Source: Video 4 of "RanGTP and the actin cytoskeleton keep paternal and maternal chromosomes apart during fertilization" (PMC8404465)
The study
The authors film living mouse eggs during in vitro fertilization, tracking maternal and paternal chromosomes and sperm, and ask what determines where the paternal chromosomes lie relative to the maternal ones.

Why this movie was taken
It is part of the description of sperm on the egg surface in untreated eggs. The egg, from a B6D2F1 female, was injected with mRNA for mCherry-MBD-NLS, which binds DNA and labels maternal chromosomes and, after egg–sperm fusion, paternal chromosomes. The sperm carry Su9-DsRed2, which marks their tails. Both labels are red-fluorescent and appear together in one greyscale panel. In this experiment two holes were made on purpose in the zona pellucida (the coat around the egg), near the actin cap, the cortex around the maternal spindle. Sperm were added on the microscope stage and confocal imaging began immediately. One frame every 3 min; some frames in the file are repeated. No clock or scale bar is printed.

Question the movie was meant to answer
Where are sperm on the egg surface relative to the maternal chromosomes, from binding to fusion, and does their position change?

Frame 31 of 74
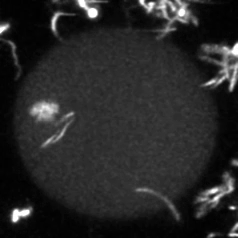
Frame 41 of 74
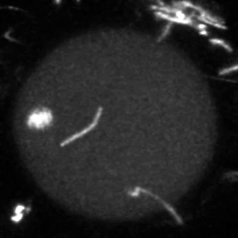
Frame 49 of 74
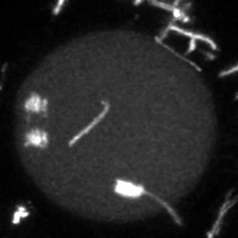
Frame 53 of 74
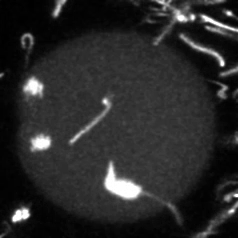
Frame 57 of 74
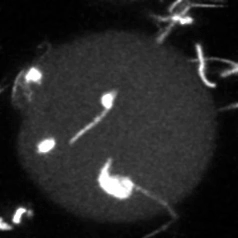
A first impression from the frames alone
The sperm that arrived beside the maternal chromosomes moved away head-first while the far end of its midpiece moved much less. Seen: from about frame 33 to 41 the end that later carries chromatin moved about 0.2 egg radius away from the maternal cluster, while the other midpiece end moved mostly along the egg and little away. By frame 49 the whole midpiece had shifted outward. The first sperm's midpiece barely moved over this time. Inference: the head, or its membrane attachment, may have been displaced away from the actin cap, by cortical flow, by flagellar thrust before fusion, or by low adhesion near the cap. The roughly equal delay before labelling in the two sperm allows fusion on arrival. In that case fusion may have started near the maternal chromosomes and the paternal chromatin was moved away afterwards. Alternative: the egg rolled about an axis passing near the first sperm. The chromosomes moved slightly toward the margin as the sperm moved inward, which a roll could produce if the two lie at opposite depths.

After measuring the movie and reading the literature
Sperm near egg chromosomes slides away head-first
In one filmed mouse egg, a sperm that settled close to the egg's chromosomes slid about 10 micrometres away from them, head end leading, before its own DNA became visible; the source paper reports this motion and shows this same cell.

A mouse egg keeps its chromosomes under an actin-rich cap where sperm rarely fuse. Here two sperm fuse with one egg: one binds far from the chromosomes, one settles beside them. So the finding rests on one sperm in one egg (1 of 1 near sperm moved away; 0 of 2 distant sperm, one here and one in Video 1, did).

The motion is real. Between frames 33 and 47 (21 min) the near sperm's head end went from 13 to 28 um from the maternal chromosomes in projection. The far midpiece end did not simply lag: it swung along the egg and came nearer, 20 to 12 um, as the midpiece bent, then drifted out to 15 um. Against the title, it travelled 17 px to the head's 22 px. The other sperm's head stayed 43-45 um away.

Rolling of the egg does not explain it. Rigid fits fail across the early swing (5.6 px at best for frames 33-37). The later drift alone could be fitted by a 13-16 degree roll, so I tested what that roll would do to the first sperm. Its midpiece line should shift roughly 8-16 px at two positions; it shifted 1-3 px. This assumes that midpiece rides on the egg rather than being held in the zona.

If the sperm and chromosomes lie in the same half of the egg, which the projection cannot show but the authors' classification implies, the head crossed 43 to 65 degrees by frame 45, the paper's ring-like zone. Juno structures flow outward there in Video 3. Transport by the surface is therefore my best reading, at 0.6. Against it, Juno in Fig. 3C appears slower, about 0.2 against 0.7 um/min, and flagellar pushing remains possible. Cause and actin dependence are untested.

The paper already reports this. Fig. 3D is this egg, Fig. 3E plots many sperm, the legend and text state the motion, and Fig. 8 draws the transport.

Timing is the one open point. The paper takes DNA labelling as fusion. Label came 24-27 min after a settled tail in 3 of 3 sperm from two eggs, while other work puts fusion minutes after contact. If so here, the sperm moved after fusing. But the polar-body clock argues for late fusion, and a referee raised a related worry already. I give fusion on arrival 0.22. Overall: real, partly misdescribed in the far-end detail, and known.

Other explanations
1. Whole-egg roll as main cause (0.05, lowered by a new test). f33-41: best rigid 3D fit of four landmarks leaves 4.6 px RMS with about 10 px drift, same-half 7.2 px; f33-37 best 5.6 px, against about 1 px for f33-35. f37-47: chromosomes and sperm 2 alone fit a 13 deg roll at 0.33 px (opposite depths) or 15.6 deg at 1.25 px (same half), and f37-41 with sperm 1 fits at 1.1 px, so those landmarks do not exclude it. New test: the f37-47 roll would carry the inner part of sperm 1's midpiece about 11-14 px, for either depth side and for egg radius 94-100 px (range about 9.8-16); its line shifts only 1.2 px (x=158) to 2.6 px (x=166), where the roll predicts roughly 8-16 px across the line. Condition: sperm 1's midpiece rides on the egg; its tail might be held in the zona. A small roll can add a little.
2. Flagellar thrust or residual beating before fusion (0.25). FOR: doubled image at f31, fast f35-37 swing; flagellum moves the head before fusion (PMC4990900, PMC12894720); the speed mismatch above. AGAINST: 12-15 min of steady drift with one sharp line per stack, whereas beating lasted about 2 min before fusion in PMC4990900 (zona-free eggs).
3. Low adhesion near the cap with passive slip (0.1). Not separable here.
4. Fusion on arrival then transport concerns timing, not force; see novel_case.

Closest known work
Nearest: PMC8404465 (opened; source): same cell, same motion, same proposed transport. What is left: the two midpiece ends move differently, and the rotation check, in 1 sperm; small additions.
PMC4990900 (opened): beating stops about 2 min after contact, fusion within a minute of that, DNA confined to the head for about 45 min; bears on whether MBD label is late. Different: zona-free eggs, no spindle-relative position in the passages read.
PMC12894720 (opened, passages): head movement arrest marks fusion; polar body protrusion begins 28 min after fusion. No movement away from spindle found in the passages read.
PMC10450504 and PMC7864974: abstracts only; Juno/CD9 organisation, and later pronuclear migration.

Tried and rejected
Repeated frames: removed. Stage drift: centre-corrected head displacement f33-41 is (23.2,-6.5) px, so the motion stays. Rigid roll: rejected for f33-37 by landmark fits and for f37-47 by the predicted but absent shift of sperm 1's midpiece, if that midpiece rides on the egg. Label growth mistaken for motion: no head-end rise before f49. Juno speed against sperm speed: read by eye from Fig. 3C, V3 has no scale, kept as a caveat against transport. V7: no tail label.

